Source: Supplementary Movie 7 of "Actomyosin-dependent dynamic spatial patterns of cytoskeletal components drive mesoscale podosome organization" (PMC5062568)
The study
The authors film human monocyte-derived dendritic cells on glass. These cells form clusters of podosomes, small adhesive structures with a core of filamentous actin. They use time-window image correlation analysis (twSTICS) to measure the direction and speed of movement of fluorescent features.

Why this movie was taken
It is a probe comparison in untreated cells. Three cells are stacked: the top two express actin-GFP (labelled actin itself), the bottom one LifeAct-GFP (a probe that binds filamentous actin). Right: confocal fluorescence in grey, as a moving average of 10 frames. Left: the same cell after a filter that removes static signal, overlaid with arrows calculated over 10 frames; arrow direction gives the direction of movement, arrow size and colour its magnitude (blue 0 to red 0.50 µm/min). Images were taken every 15 s at 37°C; the printed clock runs from 0 to 10 min. White scale bars 10 µm.

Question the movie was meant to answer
How does the actin signal move in and around podosome clusters over time, and how do the maps from the two labels compare?

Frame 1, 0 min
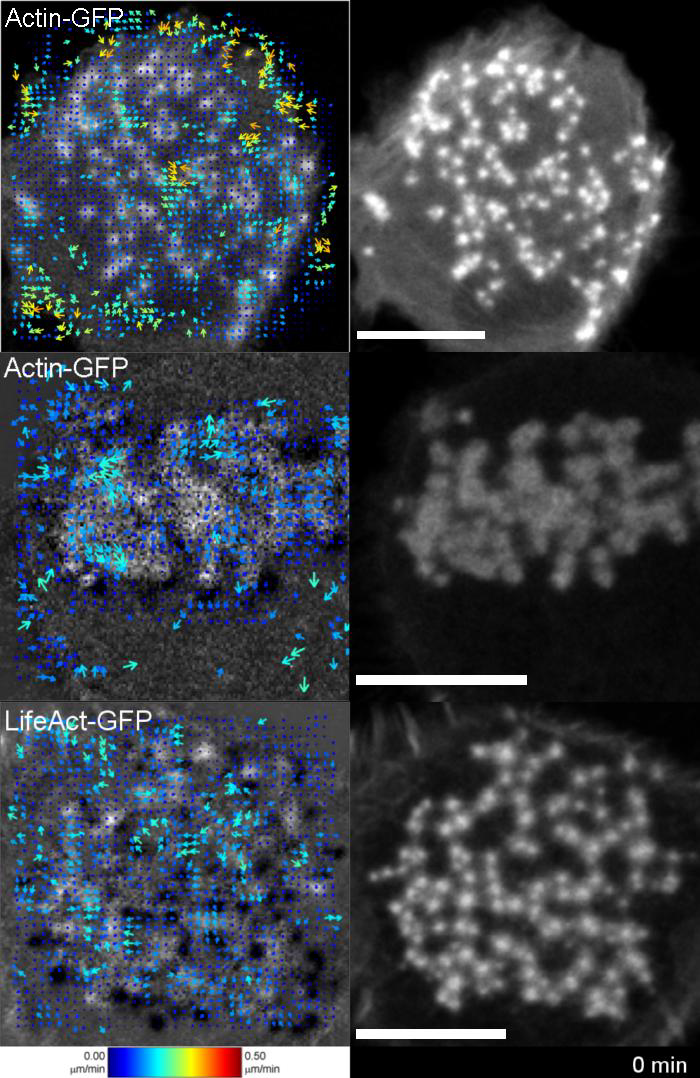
These dendritic cells grip the glass with podosomes, and actin-GFP and LifeAct-GFP both mark their cores as bright puncta, gathered in one broad cluster per cell. From other work, Arp2/3 and WASP build each core of branched actin, a ring of integrins, talin and vinculin surrounds it, and myosin-bearing filaments link neighbouring cores, so assembly and tension can be shared across the cluster. Actin-GFP labels actin itself, monomers included, whereas LifeAct binds existing filaments; similar maps would argue that the movement belongs to the actin network rather than to one probe.

All three clusters are already established. The top cell holds distinct cores in small groups, with filament bundles along its margin; the middle cell's cores are so crowded that they blur together; the LifeAct cell's cores form connected chains around core-free gaps. Most of the actin signal is nearly stationary over this 2.5 min window, but local patches move together at roughly 0.1–0.2 µm/min, in different directions within one cluster. Both probes show this, so podosomes are probably coordinated locally rather than drifting as a sheet. The top cell's faster vectors, about 0.3 µm/min or more, lie mostly near its edge, perhaps from lamellar actin, though vectors in dim areas are less reliable. Core turnover could also mimic displacement.

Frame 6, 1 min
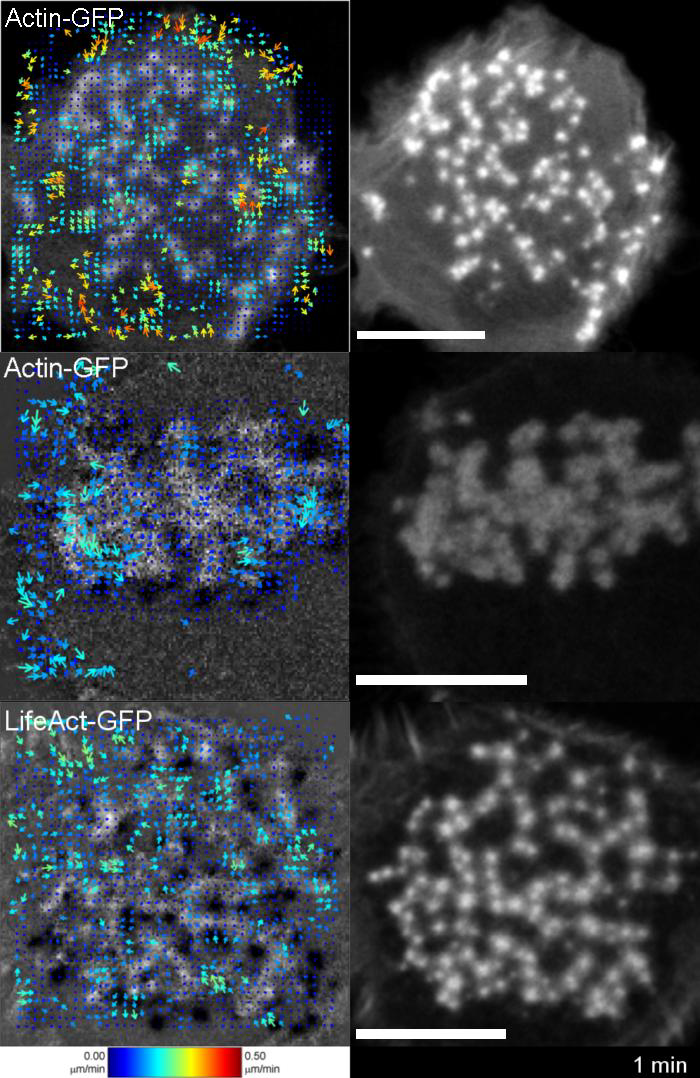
The podosome clusters keep their layout while the actin within them moves in shifting local patches. Most cores in all three cells can be matched to their place a minute ago, typically displaced by only about 0.1 µm, less than their own width.

In the middle actin-GFP cell, coordinated movement fades in the upper part of the cluster but continues along one flank, where the vectors now follow a curved path. The cores there shift much more slowly than the map's 0.1–0.2 µm/min, so neighbours growing and shrinking out of step may contribute as much as pulls through linking filaments.

In the top cell, a fast patch (about 0.3–0.4 µm/min) appears among cores well inside the cluster, and some of those cores do shift. Other fast vectors ring a few small podosomes at the cluster's rim, beside a dark oval that is probably the nucleus. Their actin has fallen by almost half, so these vectors probably report disassembly.

In the LifeAct cell, actin near the bundle-bearing margin moves mostly inward, reaching about 0.2–0.25 µm/min, perhaps retrograde flow. Successive maps share most of their images, so some persistence is built in.

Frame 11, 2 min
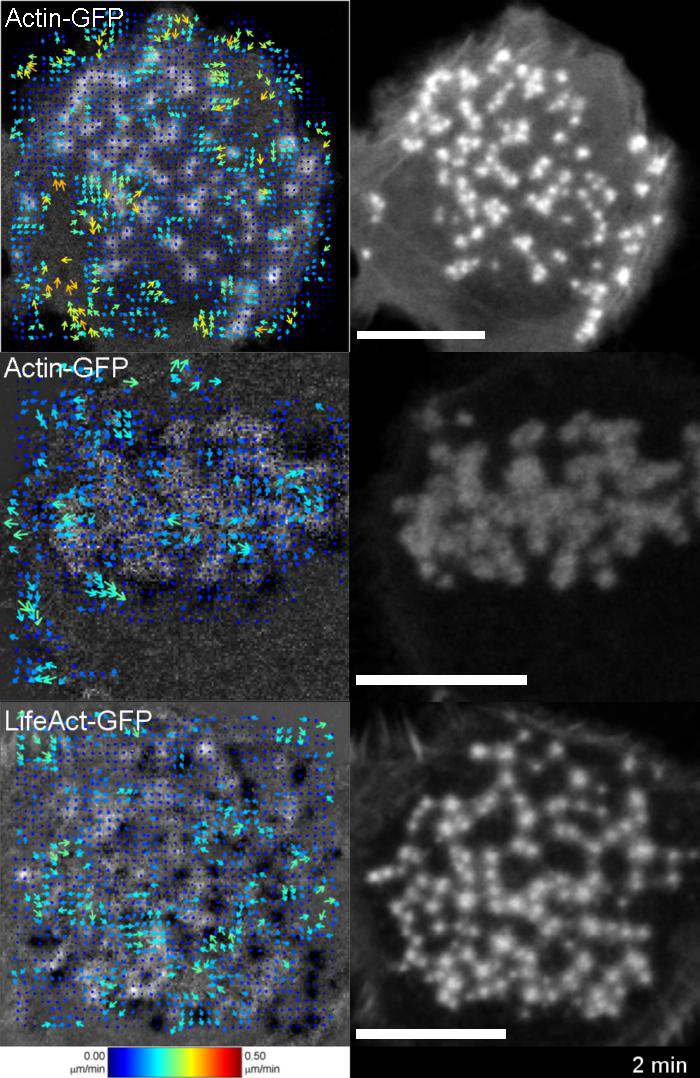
The actin in each cluster is changing direction locally within about a minute, and in the top cell podosomes are being lost at the cluster's fringe. In the middle actin-GFP cell, the curved movement along one flank first runs alongside the cluster's edge, then turns outward and weakens; slower coordinated patches spread through the interior and the opposite end. This argues against a steady stream there. A shifting balance of pulls between linked cores or unsynchronised growth of stationary cores would both fit; tension is not measured.

In the top cell, the fast patch inside the cluster dies down, and the cores there now form a looser arc of smaller puncta, so uneven core growth or loss probably contributed to those vectors. The small podosomes beside the dark oval have almost disappeared, and a separate side group is dimming as well.

In the LifeAct cell, inward movement near the margin becomes sparse while patches appear deeper among the cores, weakening my suggestion of sustained retrograde flow. Both probes thus report transient, local movement; since the maps still share about half their images, real switches could be sharper.

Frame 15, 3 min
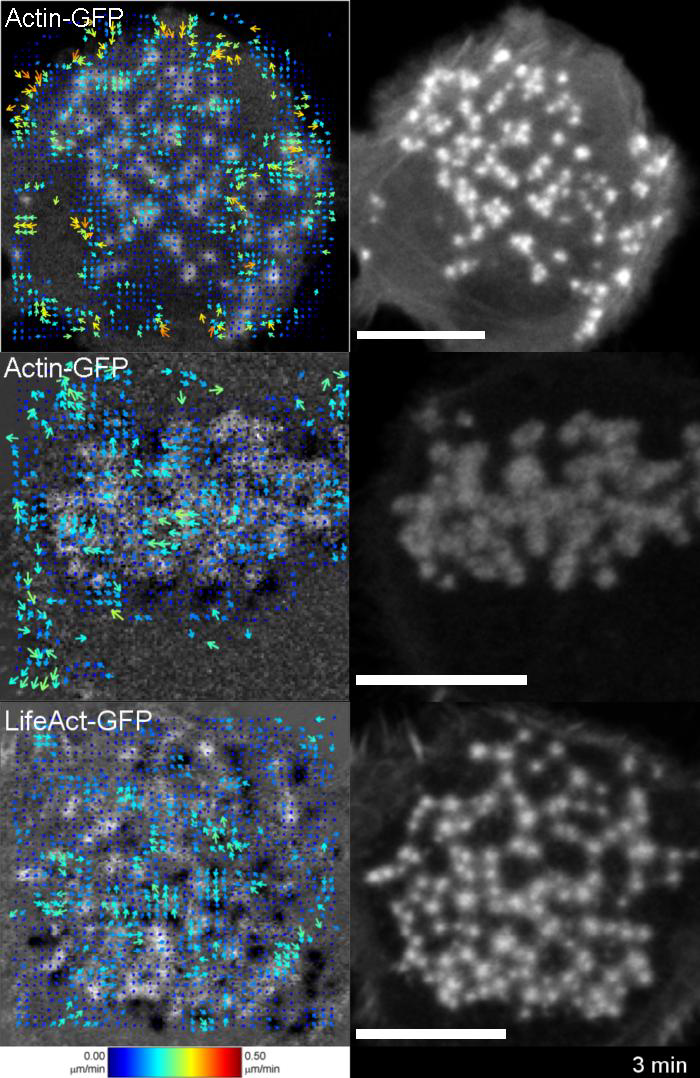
The actin keeps switching where it moves together, and in the top cell podosome turnover is now a clear contributor to the vectors. The small group at that cell's side, apart from the main cluster, loses about half its actin over this minute, and a lone core between it and the cluster fades too. Vectors beside them turn and reach about 0.3 µm/min, so some probably report actin being lost unevenly from cores rather than carried along. New vectors also appear among the small, faint puncta between the main cluster and the marginal cores, while much of the main cluster stays quiet.

In the middle actin-GFP cell, the curved flank movement has faded. A central patch has built up gradually to about 0.2–0.25 µm/min, mostly in one direction. The cores beneath it shift at only about 0.05 µm/min and some dim slightly, so a small pull and uneven core growth both remain possible; from other work, podosome cores in dendritic cells oscillate in coordinated waves [PMC10202956].

LifeAct again reports scattered patches of about 0.15–0.2 µm/min among its chains and core-free gaps, resembling the middle cell more than the faster top cell. Differences between cells may therefore matter as much as the probe.

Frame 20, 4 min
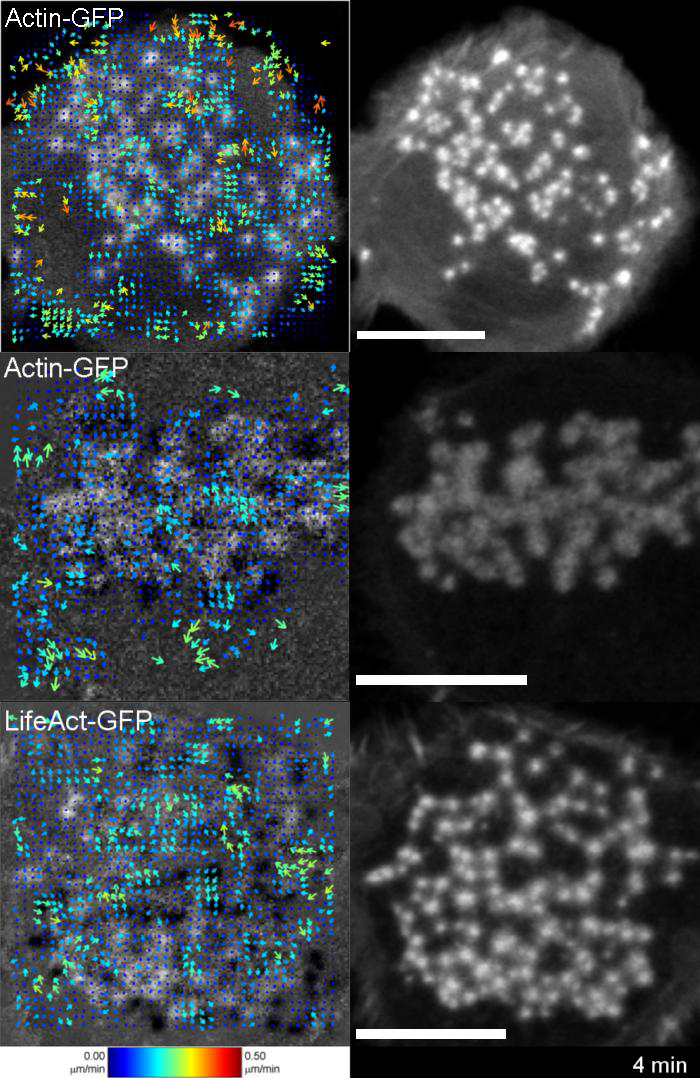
Coordinated actin movement appears among new sets of cores while the top cell finishes losing its side podosomes. In the middle actin-GFP cell, the central patch stays strong at first, then turns and fades, while a patch among adjacent cores strengthens, running obliquely at about 0.15–0.2 µm/min. The cores between them stay nearly still, so tension redistributing through linking filaments, a wave of core growth, or two independent events would look similar.

In the top cell, the dim side group is gone, and so is the lone core beside the cluster: these podosomes have disassembled. A separate punctum closer to the cell edge behaves differently, becoming slightly brighter over the same minute, so neighbours are not losing actin together. Vectors also spread through the previously quieter main cluster, mostly about 0.15–0.25 µm/min; the fastest remain near the margin.

The LifeAct cell becomes more active too: vectors above about 0.15 µm/min roughly double and some reach 0.25. One of its chains is breaking up and faint puncta appear in the neighbouring gap, although most gaps persist. Its speeds now match or exceed those inside the middle actin-GFP cluster, making it less likely that LifeAct simply suppresses this movement.

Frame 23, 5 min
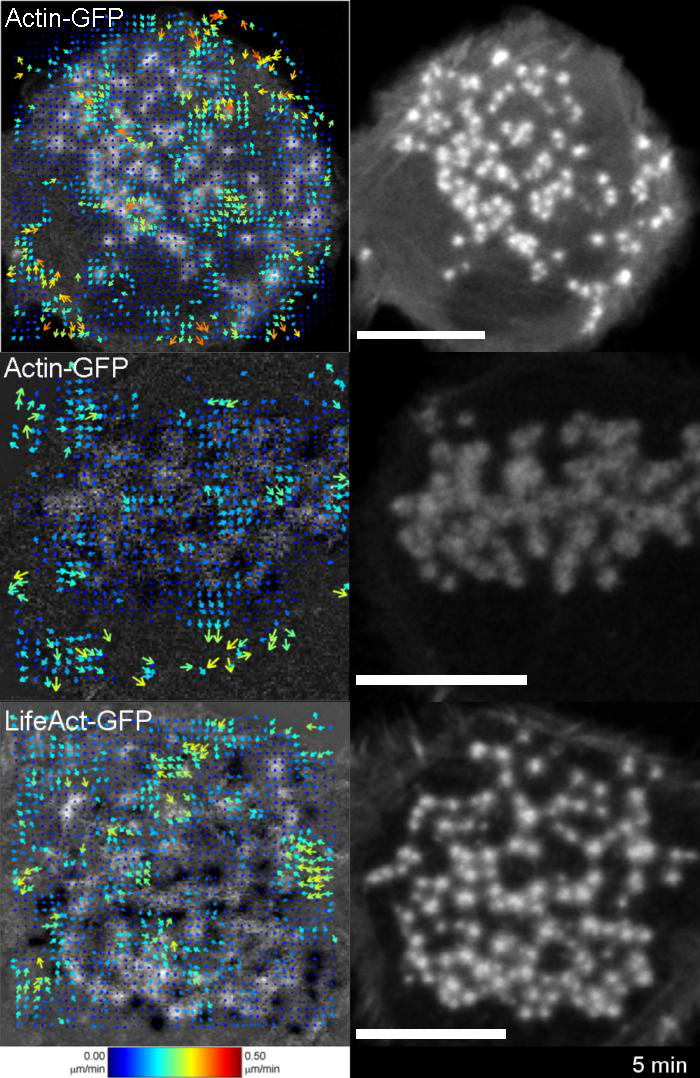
Coordinated actin movement becomes more localised, most clearly in the LifeAct cell. There, several interior patches weaken while one at the cluster's side, already present a minute ago, becomes more aligned and reaches about 0.25–0.3 µm/min. The cores beneath it hardly move but their actin rises, so this is not disassembly; uneven core growth explains it at least as well as a shared pull through linking filaments.

In the middle actin-GFP cell, the oblique patch fades and its neighbourhood turns to slower movement in another direction, while a small separate patch gains strength nearer one end. No continuous handover between them can be followed, and independent local changes fit equally well.

In the top cell, podosome loss moves on to new sites. The lone punctum near the cell's side has begun to dim, one of the cores at the cluster's nearest corner is fading, and the small puncta between the cluster and the margin have almost vanished while brighter cores beside them persist. Fast vectors continue among interior cores and along the margin. LifeAct can therefore report movement within a cluster as fast and coherent as actin-GFP does.

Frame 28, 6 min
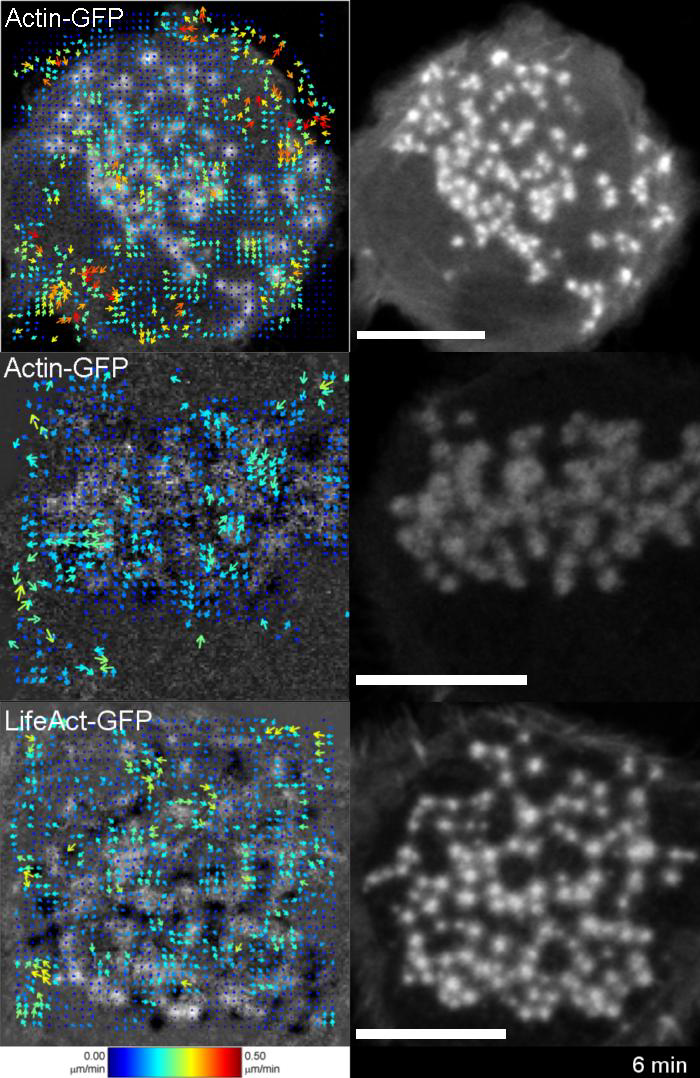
The top cell clears podosomes from one flank while actin at its edges moves faster; in the other two cells activity shifts between sites. The lone punctum at the top cell's side has faded to a trace, one core at the cluster's nearest corner has gone, and its neighbour is fading. Vectors in this emptying region and along the opposite margin rise to about 0.4–0.5 µm/min. Several of the fastest lie beside the fading corner core, so they probably combine core loss with filament rearrangement in the thin cell edge. Toward the opposite margin, meanwhile, surviving single cores enlarge into small groups.

In the middle cell, several groups of cores become active together: one near the cluster's end builds to about 0.2 µm/min, directed mostly outward, while patches farther inside form with different directions. The cores barely move, but dark gaps begin to open between them, so the crowded cluster is resolving into separate podosomes.

LifeAct's side patch fades, yet about as many fast vectors, some near 0.3 µm/min, are scattered elsewhere in that cell. With this probe too, strong coordination at one site is transient while overall activity continues.

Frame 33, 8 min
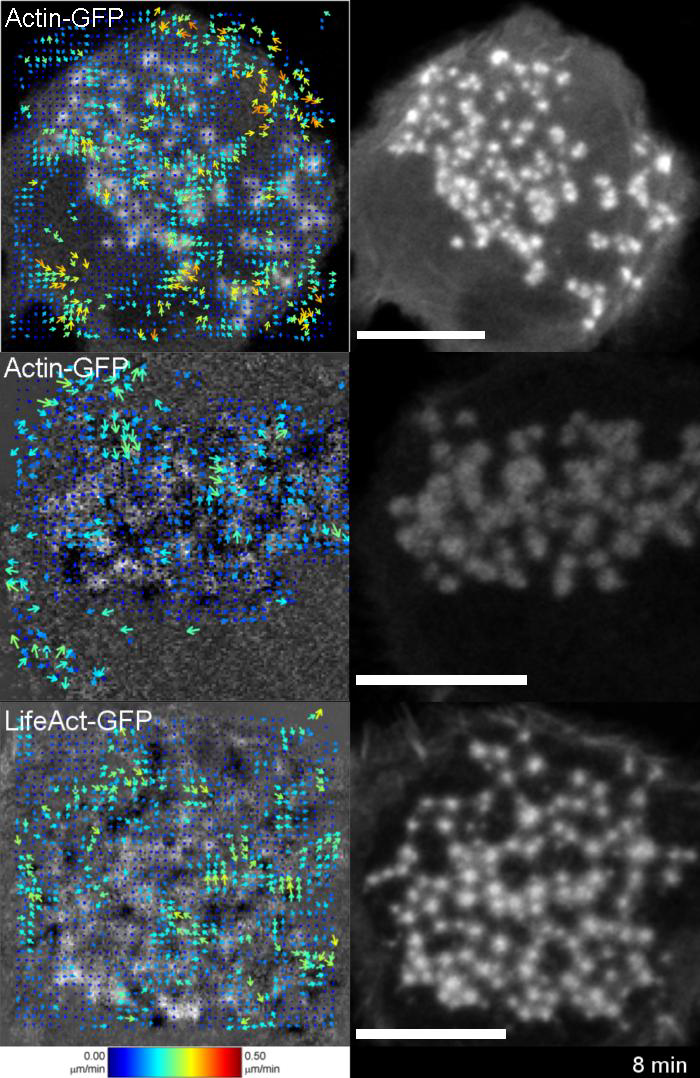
Actin activity moves to new sites, and the top cell's flank becomes free of podosomes. In the middle actin-GFP cell, the outward-directed patch near the cluster's end persists at first, then dies away; another builds at the cluster's edge near the outlying cores, pointing largely inward at about 0.2 µm/min. The cluster's outline does not follow either one, so these are local changes without net transport of the cluster, whether they come from opposing pulls or from uneven core growth.

In the top cell, the fading core at the cluster's corner and the last trace of the lone punctum disappear. The fast vectors in that region slow stepwise from about 0.4–0.5 to roughly 0.3–0.35 µm/min over the same period, consistent with core loss having contributed; what remains probably reflects filament rearrangement in the thin edge. At the opposite margin, a faint actin sheet begins to show beyond the edge bundles.

In the LifeAct cell, interior patches reach about 0.25–0.3 µm/min in different directions. Many chains and gaps remain recognisable, but small new puncta are appearing between cores, so some of the vectors may come from podosome assembly.

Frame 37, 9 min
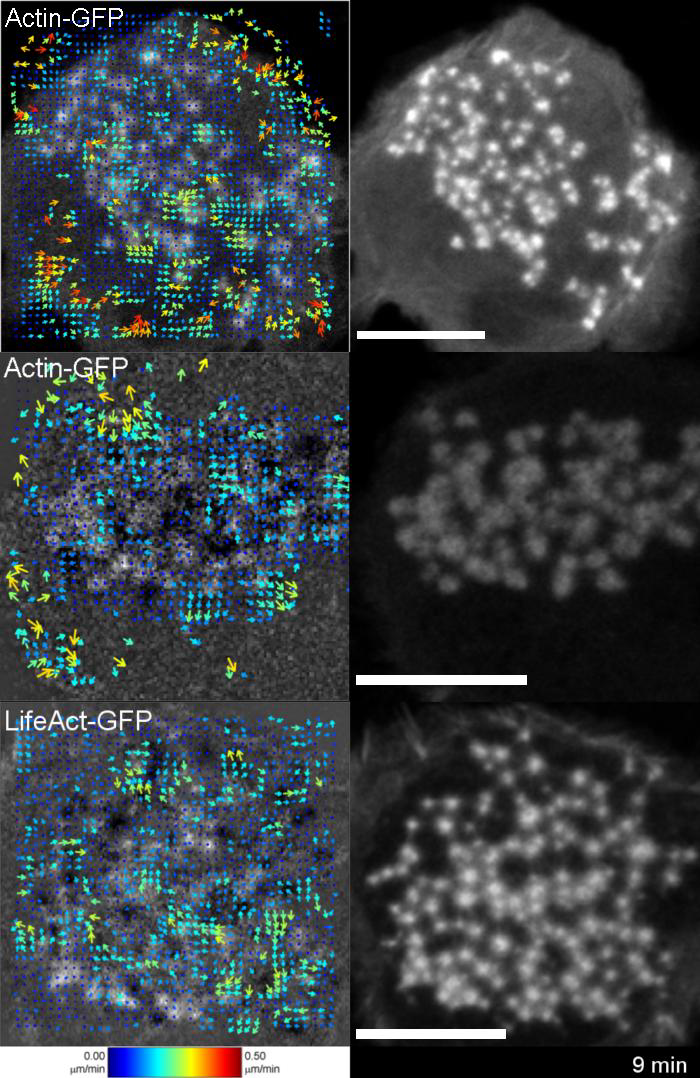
The top cell is protruding: a thin actin sheet advances beyond the edge bundles next to its marginal podosomes, by almost 2 µm in about a minute. That exceeds the map's 0.5 µm/min ceiling, and averaging over 10 frames makes its timing approximate. Rapid outward assembly of a lamella is likely. The marginal podosomes do not advance with it. In the core-free region on the cell's other side, vectors climb back to about 0.4–0.5 µm/min; with no cores left there, recurring filament rearrangement in the thin edge is the likelier source.

In the middle actin-GFP cell, the inward-directed patch persists, and on the far edge, quiet a minute ago, a second patch builds stepwise among the outermost cores to about 0.2–0.25 µm/min, directed outward. Both edges thus move roughly the same way, but much of the interior between them stays slow, so separate pulls or uneven edge growth fit better than the cluster sliding as a sheet.

In the LifeAct cell, two strong interior patches fade and another aligns toward the cluster's side at about 0.2–0.25 µm/min, while one deep among the cores keeps its direction. More cores are now visible and the gaps are narrowing, so assembly continues alongside this movement.

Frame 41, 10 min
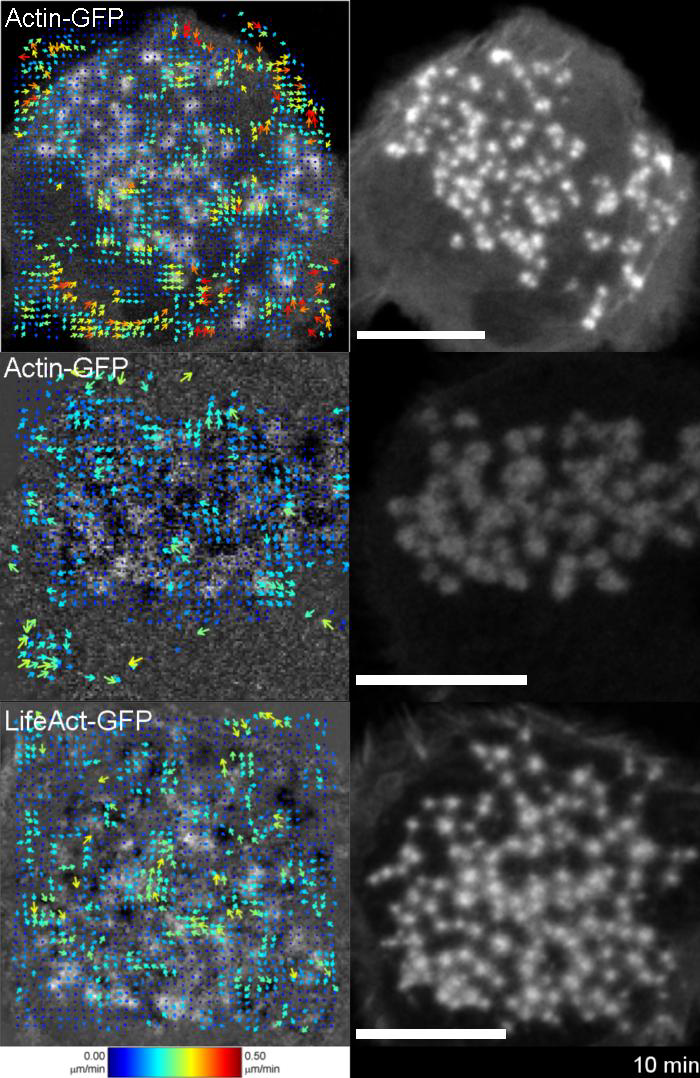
The top cell's actin sheet keeps spreading past its marginal podosomes as the movie ends, while actin in and around all three clusters is still reorganising. The sheet advances by at least another 0.7 µm before reaching the limit of the view. In the core-free region on the cell's other side, the scattered fast vectors align stepwise into a curved path of about 0.3–0.4 µm/min, skirting the cluster. Coherent flow or remodelling of the thin actin network is likely there, though the dim signal shows no filaments to follow.

In the middle actin-GFP cell, the outward movement among the far-edge cores peaks near 0.25 µm/min, then weakens and turns more parallel to the edge. The inward patch opposite also slows and breaks up. Both fade without the cluster having shifted, further evidence against sheet-like sliding.

In the LifeAct cell, the side patch disperses and a central one aligns at about 0.25–0.3 µm/min among cores that are now more evenly and closely spaced. The deeper interior patch still holds its direction, so not every patch is brief. Both probes report local movement within a largely stationary cluster; one LifeAct cell cannot separate small probe effects from cell-to-cell variation, and tension remains inferred.

